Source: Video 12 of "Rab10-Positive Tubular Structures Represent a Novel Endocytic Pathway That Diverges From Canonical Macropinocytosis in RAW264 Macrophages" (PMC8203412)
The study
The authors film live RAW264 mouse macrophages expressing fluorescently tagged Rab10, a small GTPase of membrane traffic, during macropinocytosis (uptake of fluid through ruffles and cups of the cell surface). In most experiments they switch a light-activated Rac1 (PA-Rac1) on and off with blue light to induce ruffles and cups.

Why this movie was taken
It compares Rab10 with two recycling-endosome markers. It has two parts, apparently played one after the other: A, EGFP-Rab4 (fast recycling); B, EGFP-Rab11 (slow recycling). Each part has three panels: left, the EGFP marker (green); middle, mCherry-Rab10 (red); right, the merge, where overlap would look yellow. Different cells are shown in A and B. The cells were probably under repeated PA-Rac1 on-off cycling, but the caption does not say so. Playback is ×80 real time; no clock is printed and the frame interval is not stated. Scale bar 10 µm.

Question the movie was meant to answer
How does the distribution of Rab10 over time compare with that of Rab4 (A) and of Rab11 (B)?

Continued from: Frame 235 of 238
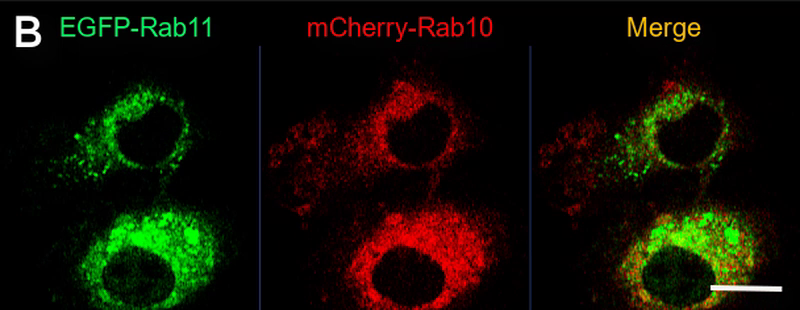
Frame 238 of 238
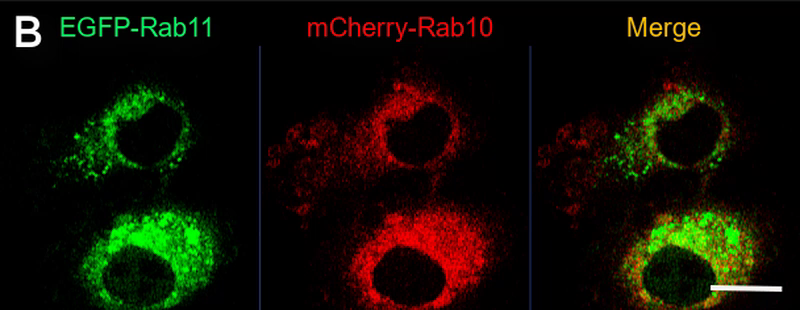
The upper macrophage ends the sequence with Rab10 still on its peripheral membranes. Small loops and clumps persist along its outer margin and shift only slightly: one clump beside the loops looks a little denser, and a small Rab10 patch stands out at another tip of the cell. These are probably ruffle folds, cups or small macropinosomes, but the changes are too slight to show new recruitment. Rab11 stays on its inner puncta and marks neither site.

The lower cell keeps dense signal in both channels, so the extent of Rab10 and Rab11 sharing inside it remains unresolved.

Across both parts, Rab10 repeatedly gathered on peripheral membranes and left. Rab4 stayed on separate endosomes throughout. Rab11 stayed mostly on its own puncta too, but it faintly traced part of the two largest Rab10 compartments in the upper cell and briefly outlined some Rab10 rings in the lower one. That weak, selective and passing overlap argues against a wholesale handover to either recycling route, while leaving limited contact with the Rab11 route possible. Membrane fate cannot be followed from the Rabs alone.

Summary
RAW264 macrophages drink fluid by raising actin ruffles and cups that can close into macropinosomes. Rab10 moves between a cytosolic pool and membranes, so its outlines report local recruitment. Times are frame numbers, because the interval is not stated; most recorded images are held for two frames.

In the Rab4 pair, Rab10 began mostly diffuse (frame 1), gathered into loops and patches at the cell edges (frames 31–61), and largely left them by frame 88, while the lower cell drew in its extension by about 6 µm. Rab4 stayed on thick-walled vacuoles and puncta. Frames 89–96 are the transition between parts.

In the Rab11 pair, Rab10 was already on the upper cell's marginal loops. These reshaped into a larger rounded compartment (about frames 122–149) with a separate branched ring beside it, and faded by frame 162. A second, weaker round peaked between frames 162 and 192. A third formed an oval compartment (about frames 217–227) that dispersed, leaving small loops at the end. Rab11 stayed mainly on inner puncta, but weakly traced part of both large compartments and briefly outlined some rings in the lower cell. Shared brightness swings made intensity less reliable than shape.

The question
Rab10 differs from both markers: it comes and goes on peripheral membranes, while Rab4 and Rab11 persist on mostly separate endosomes. For Rab4, frames 31–88 show Rab10 loops appearing and disappearing without Rab4 on them. For Rab11, most Rab10 loops and rings also lacked it, but the separation is not complete. A faint Rab11 outline coincided with the wall of the rounded compartment (frames 126–149) and of the oval one (frames 217–227). In the lower cell, one ring carried speckled Rab11 at frames 176–183, and another gained a clear Rab11 outline at frame 204, which weakened before the ring vanished by frame 226. This overlap was selective and passing, so it argues against a wholesale handover but allows limited contact with the Rab11 route. Two cells per marker, one optical section and an unknown light state limit the answer.

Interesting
Rab10 repeatedly appeared and vanished at the same margin of the upper Rab11 cell, and I saw no loop move inward. Some cups may flatten back or lose Rab10 before sealing; in other macrophages, cups can look closed and still collapse into the surface when PI3-kinase is blocked (PMC8355319). I am fairly sure of the recurrence, but unsure of the membrane's fate. Volumetric imaging with fluid dextran and a membrane marker, with light pulses logged, would separate sealing, reopening and focus loss.

Rab11 joined only some Rab10 membranes, and on one lower-cell ring it appeared after Rab10 and weakened before it. I am confident that both were on that ring, less so of the order, because focus probably shifted as Rab11 appeared. They could share a recycling step, or Rab11 vesicles may dock briefly. Low-expression cells, volumetric imaging and a Rab11 knockdown would test this.

Rab4 formed thick-walled vacuoles lacking Rab10 coats, unlike the small Rab11 puncta. They could be older macropinosomes or endosomes enlarged by Rab4 overexpression. I am confident of the difference in these cells, but not its cause. Dextran pulse-chase and endogenously tagged Rab4 would test both ideas.

